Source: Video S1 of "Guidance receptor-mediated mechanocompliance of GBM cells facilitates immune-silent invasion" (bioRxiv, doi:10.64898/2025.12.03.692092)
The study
The authors use CRISPR/Cas9 to delete the guidance receptor Plexin-D1 (gene PLXND1), alone or with Plexin-B2, in patient-derived human glioma stem cells (GSCs), and examine cell shape, movement in confined space, invasion in mouse brain and the response of immune cells.

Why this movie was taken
It is the confined-migration assay for the single knockout. SD3 GSCs were seeded in entry ports of laminin-coated PDMS microchannels (10 µm high, 12 µm wide) with periodic 3 µm constrictions; no chemoattractant was added. Left panel: control (Ctrl; Cas9 with sgRNA against GFP). Right panel: PLXND1 knockout (PD1 KO). Live dyes: SPY-actin (red, actin) and NucSpot (blue, nuclei). The legend also lists MemGlow (green, membrane), but the on-screen label does not. Confocal time-lapse; methods give one image every 5 min for up to 17 h, while the printed clock runs from 00h00 to 18h08. Many file frames are repeats. Scale bar 50 µm.

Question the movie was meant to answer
How do control and PD1 KO cells move in channels with narrow constrictions, and does their movement differ?

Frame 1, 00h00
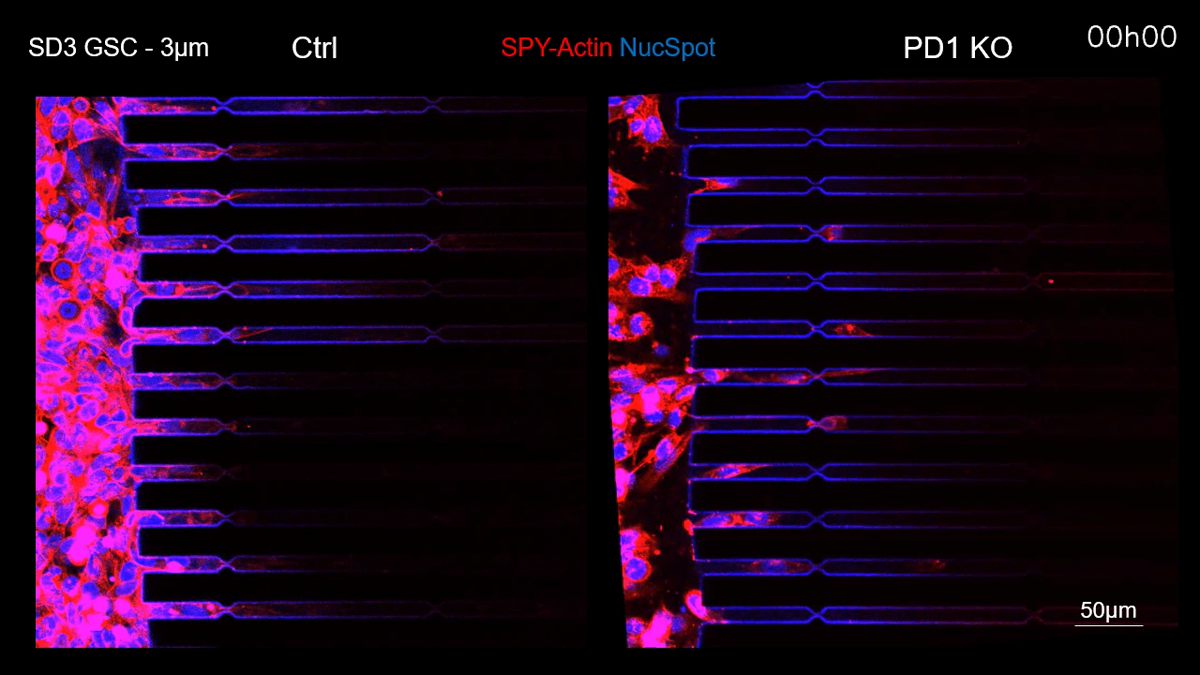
Glioma stem cells are about to be tested on the problem they face when invading brain: pulling a large, stiff nucleus through a gap smaller than itself. Laminin gives their integrins a grip, actin polymerization extends the front, and actomyosin contraction normally brings the nucleus and rear along. With no chemoattractant added, direction must come from the cells' own polarity, the channel walls and perhaps crowding from behind. Plexin-D1, a semaphorin receptor, is known in other cells to restrain integrin adhesion through its GAP domain and to sense force in endothelium, so its loss could alter traction, contractility or polarity.

Control cells already occupy the first segment of nearly every channel. In several, thin actin-rich processes reach past the 3 µm constriction while nuclei remain behind it, suggesting that the nucleus is the limiting part. Knockout cells occupy fewer channels, yet a few compact or tapered bodies already lie beyond the first constriction. Since one frame cannot show when or how they crossed, this is not yet a difference in motility. The control port is also packed and the knockout port sparse, so pushing and cell supply differ. NucSpot signal also lines the channel walls, so only discrete bodies within the lumen count as nuclei.

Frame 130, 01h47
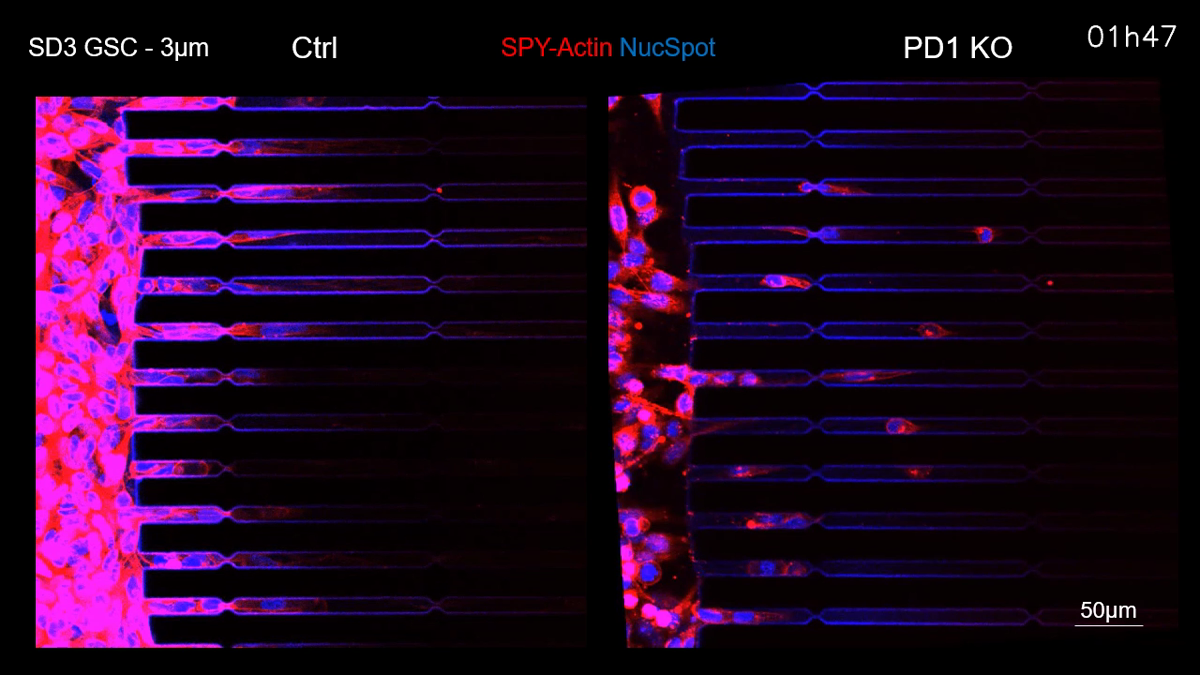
Single knockout cells are now migrating under their own power, and the 3 µm gap slows them without stopping them. In two channels a cell that started near the port stretches out and pinches its nucleus in the constriction; at 01h47 both nuclei still straddle the gap. The cell ahead of one of them travels over 100 µm, roughly 1 µm/min. Others advance with a tapered front and a rounded rear around the nucleus, as expected if actin extends the front while actomyosin contraction draws up the rear. With few neighbours, pushing cannot explain this.

Direction is less fixed: two distal knockout bodies move back toward the port, and one squeezes back through its constriction between about 01h05 and 01h30. Without an attractant, polarity probably reverses spontaneously. That cell stops against another in the first segment, which has rounded within the walls and by about 00h57 condensed its chromosomes into a broad mass, as in early mitosis.

Control nuclei also cross in several channels, but their cells advance as continuous, actin-rich files still joined to the packed port. Whether Plexin-D1 loss loosens this cohesion or low density simply leaves cells alone is unresolved.

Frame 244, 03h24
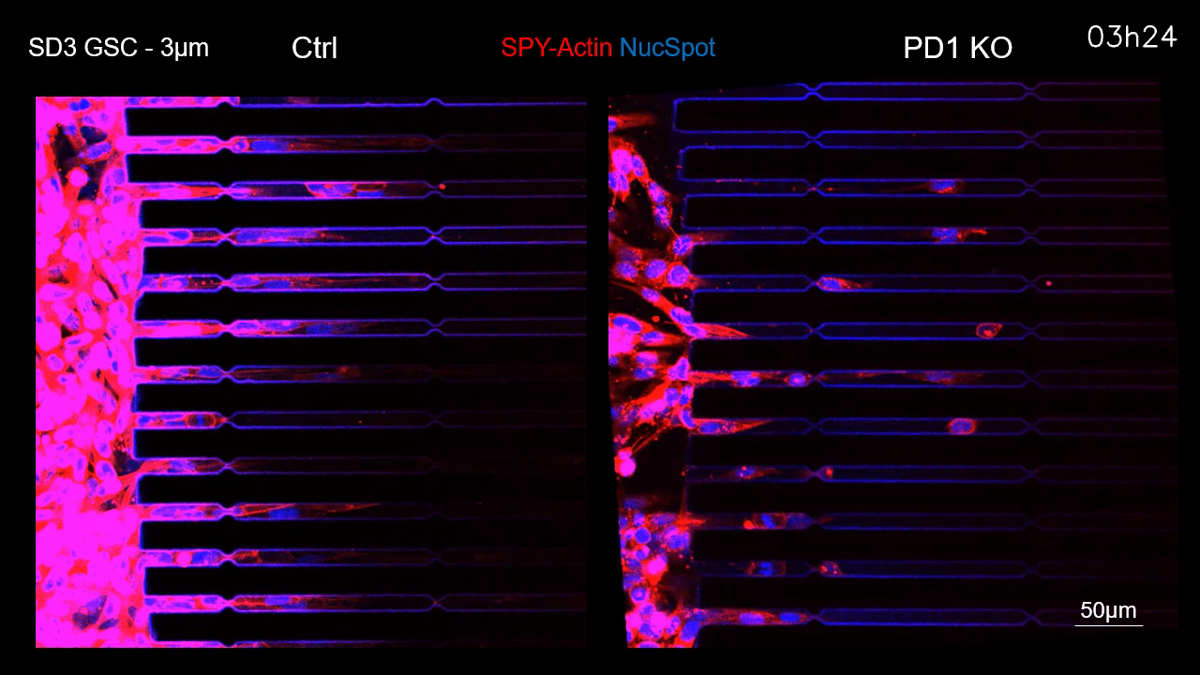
The knockout cells now show the squeeze in order: the actin-rich front threads the gap first and the nucleus follows. One cell pushes its front through around 02h18 while its nucleus waits, rounded, on the port side. By 02h48 the nucleus is pinched into an hourglass, and by 03h09 it is through. This fits a front gripping laminin while actomyosin force, pulling or pushing, deforms the nucleus; the dyes cannot separate these. A neighbour already crossing at 01h47 then covers roughly 95 µm, again about 1 µm/min, so passage has not disabled its motility.

Direction still varies. One distal knockout cell returns to the first constriction and starts threading back, another backs up until it meets a cell advancing behind it, and the one that had already crossed portward turns round and passes outward again by about 03h15.

Cells also divide in these channels. A knockout cell holds a chromosome plate across its channel from at least 02h46, a control cell forms one by 03h24, and the knockout cell that condensed earlier still shows no separation.

Control nuclei also advance. One small group stands out well past the gap, so control cohesion is not absolute. Most remain in files, and density still confounds the comparison.

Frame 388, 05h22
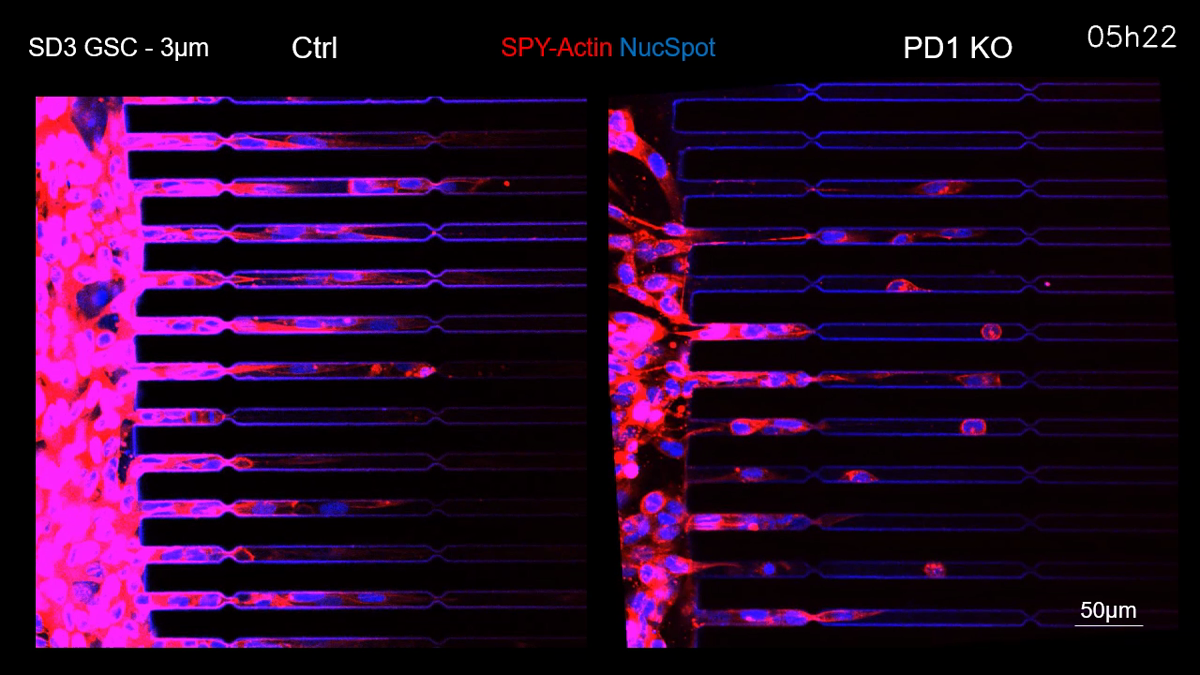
A knockout cell now completes the whole sequence from port to far side of the gap. It enters around 03h44, crosses the first segment at roughly 1 µm/min, spreads its actin front beyond the constriction by 05h01 and has its nucleus through by 05h22. The rear lags, leaving a thin actin tail about 40 µm back from the gap. Probably the front advances faster than rear adhesions release.

Passage time varies widely. In another channel, a rounded knockout nucleus waits on the port side throughout, although its actin reaches through and cells are packed behind it. Crowding evidently isn't sufficient. Another cell holds a process portward through its gap until about 04h20, withdraws it and turns outward again. Two rounded distal cells barely move.

Mitosis ends differently from cell to cell. The knockout plate separates at about 03h49 and the control one by 05h17. The knockout cell condensed since about 00h57 never separates its chromosomes; by 04h45 they have collapsed into a compact ball, as in death after mitotic arrest.

Control files advance too. One sends actin past its second constriction and then slips a nucleus through at about 05h05–05h22, while another control nucleus remains held at the first.

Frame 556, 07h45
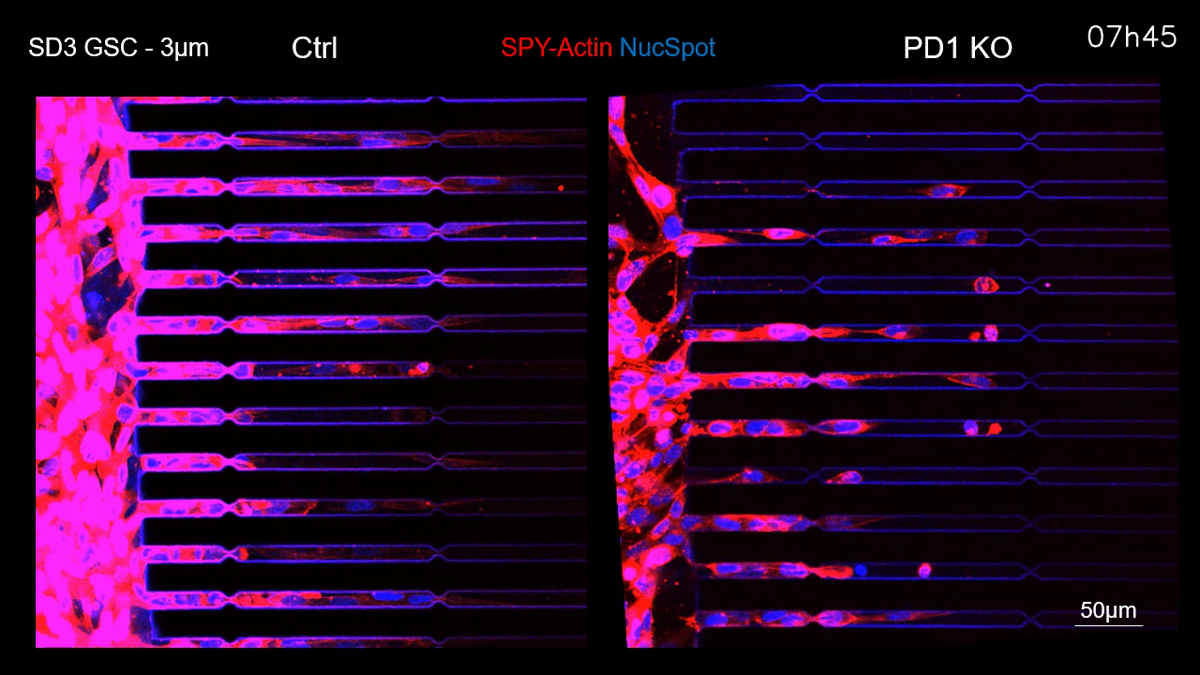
Knockout cells are now crossing the first constriction in numbers, and the long nuclear wait proves to be a delay rather than a block. In one channel the actin front slips through and forks along the walls from about 06h10; its nucleus enters the gap at about 06h40 and is clear by 07h10. In the channel held up since about 03h30, a nucleus enters only near 07h25 and is clear by 07h37–07h45. Slow loading followed by quick release suggests that force builds, or the nucleus softens, until it yields; neither was measured. Followers remain close behind, so these crossings resemble control files and pushing may contribute.

Several isolated, rounded knockout cells shrink and split into compact nuclear and actin-rich bodies, probably by dying, which may explain their immobility better than weak polarity. The chromatin ball left by the failed mitosis is carried through the gap at about 07h12–07h25 ahead of advancing cells, so a body beyond a constriction need not have migrated there. A control channel holds similar fragments, so death isn't clearly a Plexin-D1 effect.

In control, two nuclei in one channel lie beyond the second constriction by about 06h54 and another channel's nucleus is entering it, while others remain held at the first.

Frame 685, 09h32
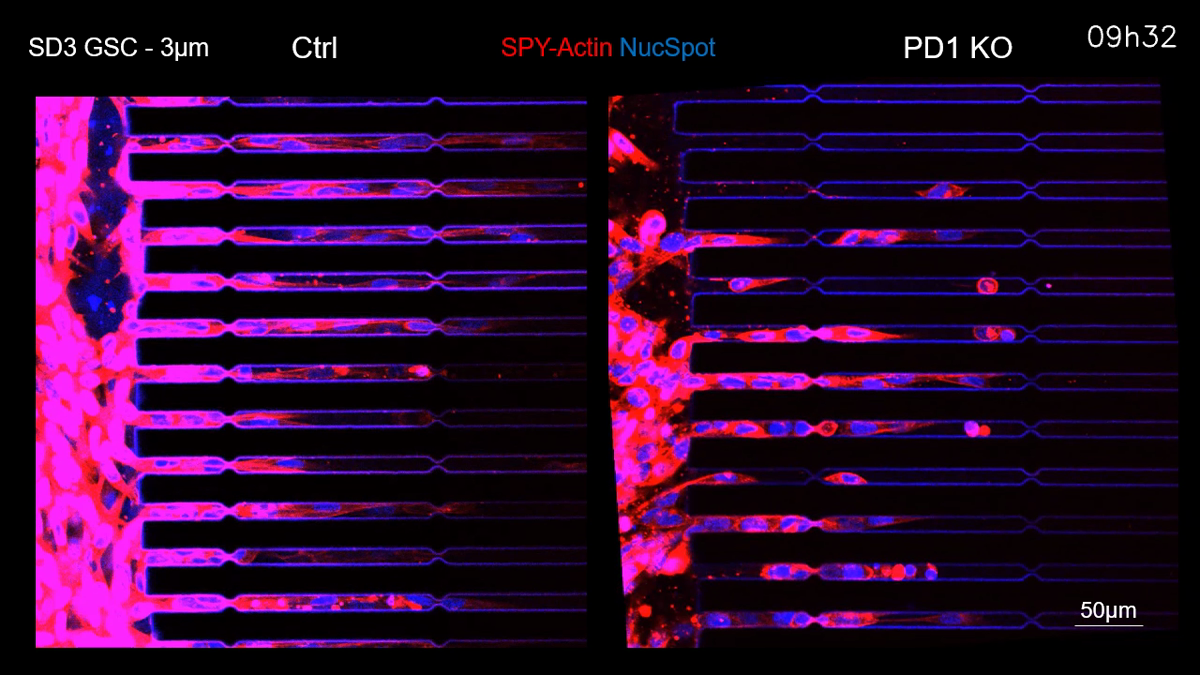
Files on both sides keep advancing as their links to the port weaken, so continuous pushing from behind is probably not essential. Around the upper control channels, port cells pull away and bridging cells disappear, leaving a widening gap behind the cells at the channel mouths. Contraction of the cohesive layer or loss of cells into channels could cause this. Those files still progress, and by 09h32 discrete nuclei lie beyond the second constriction in five channels. One knockout file also separates from its port and moves inward, shoving the remnants of dead cells ahead of it; cells within each file may still push one another.

Control files long held at the first constriction now send nuclei through, supporting a delay rather than a block. One knockout cell crosses between about 08h05 and 08h41, while another enters an empty stretch of channel alone. A third moves back portward to the first constriction by about 08h02 and then lingers there, so polarity remains reversible. No knockout nucleus passes the second constriction, but unequal starting occupancy prevents a speed comparison.

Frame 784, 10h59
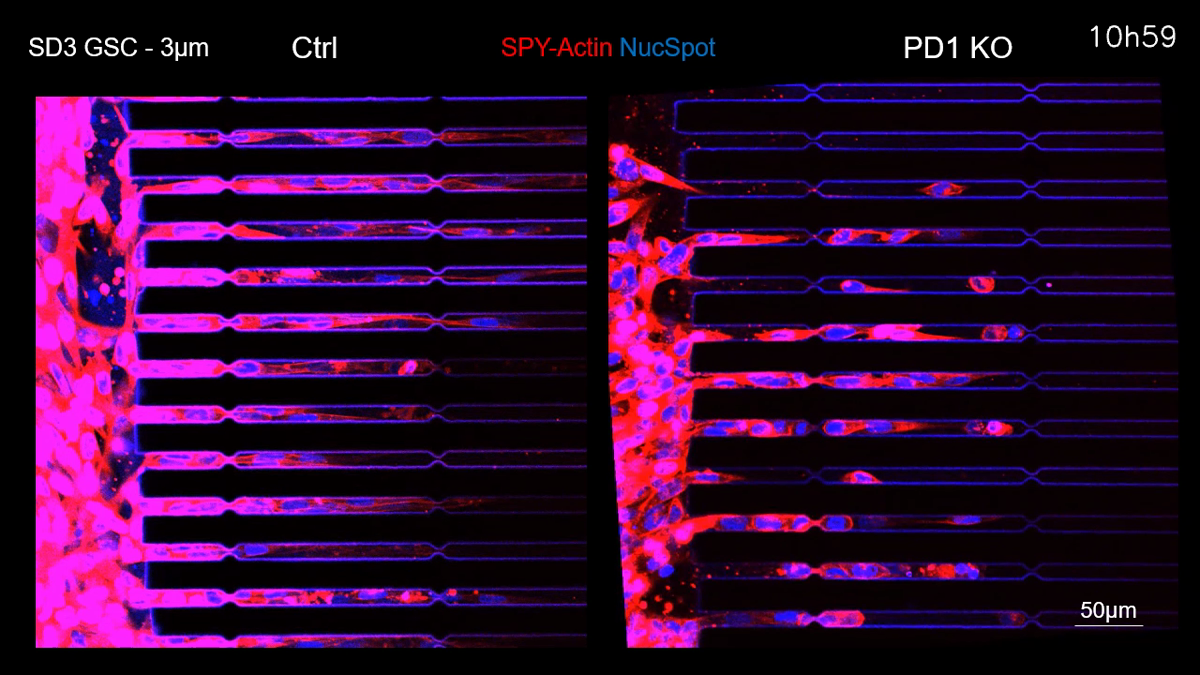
An isolated knockout cell now shows that crossing the 3 µm gap needs no neighbours pushing from behind. The cell that entered the empty channel reaches the constriction at about 10h03, its nucleus is pinched there at 10h18, and by 10h44 the nucleus is mostly beyond it. By 10h59 the cell has moved on, averaging close to 1 µm/min including the squeeze. During passage, an actin-rich rear knob remains behind the nucleus while the front spreads ahead; rear contraction probably helps, though myosin was not imaged.

Another knockout cell divides just short of its constriction. Its chromosomes form a ring at about 10h12, a plate across the channel by 10h30, and two sets moving apart along the channel by 10h46. The walls therefore neither prevent rounding nor block this division, and a cell pausing at a gap may be in mitosis rather than stuck.

A rounded distal knockout cell elsewhere tapers again, so rounding does not always mean dying. Knockout leaders separate from their files, and two approach the second constriction.

Control files also advance: nuclei clear the first constriction in channels previously held, others pass the second, and one leader leaves the imaged field. Uneven loading still obscures any difference in speed.

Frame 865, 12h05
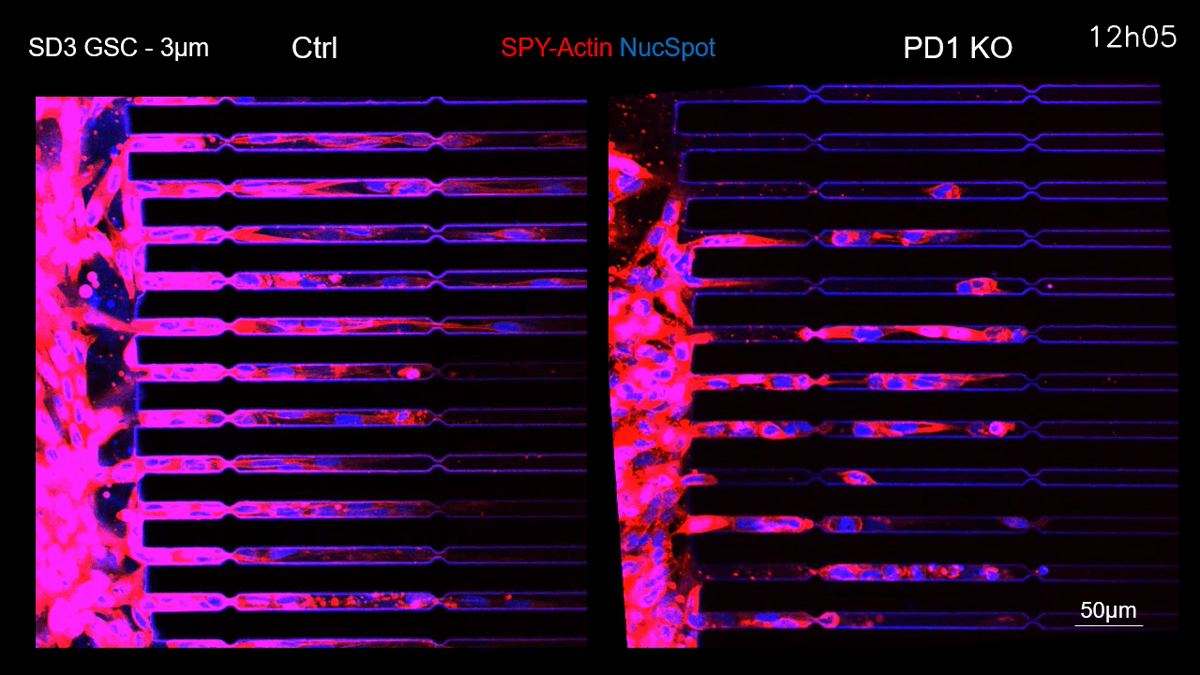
Knockout cells can move fast alone but stall against a neighbour. The isolated cell that crossed the gap earlier covers roughly 70 µm by about 11h41, around 1.6 µm/min, until it reaches the rounded cell ahead; the pair then barely advances. Contact may suppress protrusion, or the slow cell may simply plug the lumen.

One knockout file draws its rear up to the first constriction, leaving the first segment largely empty, so it no longer needs the port. In another detached file, a round chromatin body with almost no actin passes the second constriction between about 11h45 and 11h55. Similar bodies in this channel came from cells that collapsed hours earlier and have ridden ahead of the file, so this is probably a remnant pushed through, not a migrating cell. In a third channel, a knockout leader with an elongated nucleus travels alone to the second constriction and by 12h05 puts an actin front into it. Behind it, another cell rounds up and condenses its chromosomes.

Additional control nuclei also lie past the second constriction. At the control port, spindle-shaped cells stretch back across the cleared gap, so separation from the port is partly reversible. Many cells elsewhere scarcely move, so neither genotype advances uniformly.

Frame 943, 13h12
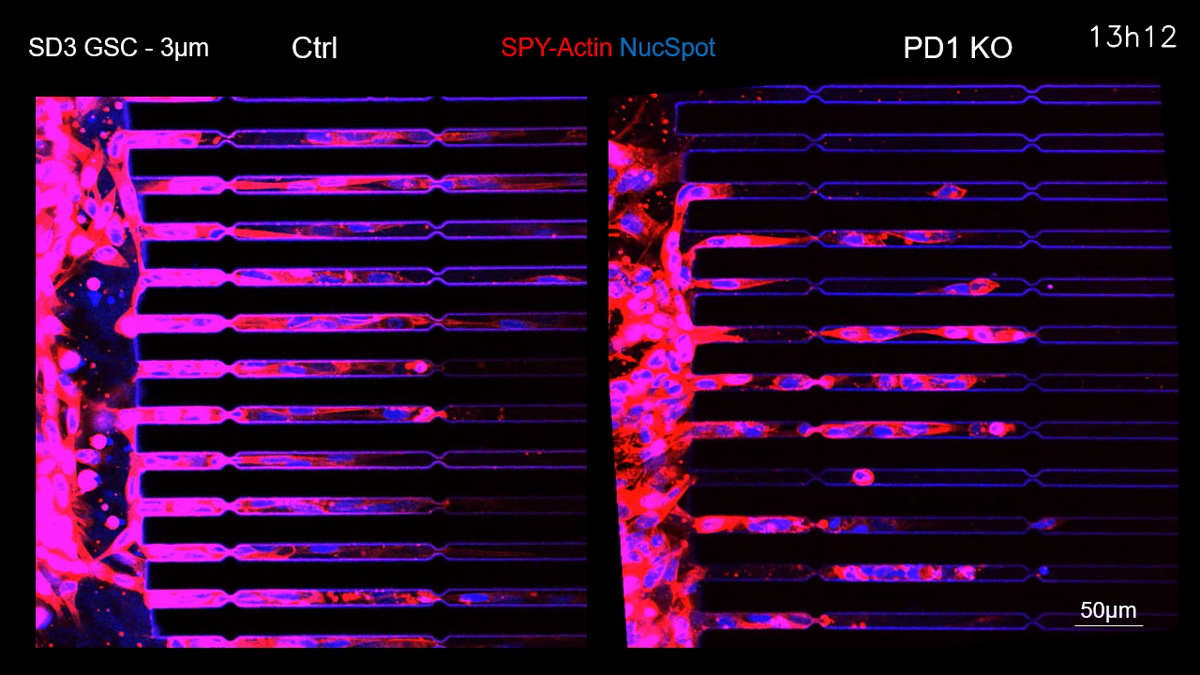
A living knockout cell now takes its nucleus through a second constriction. The lone leader that had an actin front in the gap at 12h05 pinches its nucleus into an hourglass by 12h31–12h46, and by 13h12 the nucleus, elongated to about 14 µm, is beyond. Front first, nucleus deformed, rear last: it uses the same sequence as at the first gap, with no file behind it. Further back in that channel, a knockout cell just past the first gap forms a chromosome plate and separates it by 12h59, so a cell in the segment beyond a tight gap can still divide.

A knockout cell bends around the port corner into a previously empty entrance, following the wall without an attractant. A detached file pulls its rear through the first constriction as its front reaches the second. The stalled pair still barely advances, although the trailing cell extends a process portward. Another isolated knockout cell rounds up tightly; no plate is seen, so failing health is likely.

At the control port, cells refill the upper part while the lower part empties. One stretched bridge lets go after about 12h46 and its body is drawn to the channel mouth by 13h02, fitting rear contraction. One control file also breaks, leaving a cell-free stretch beyond its first constriction.

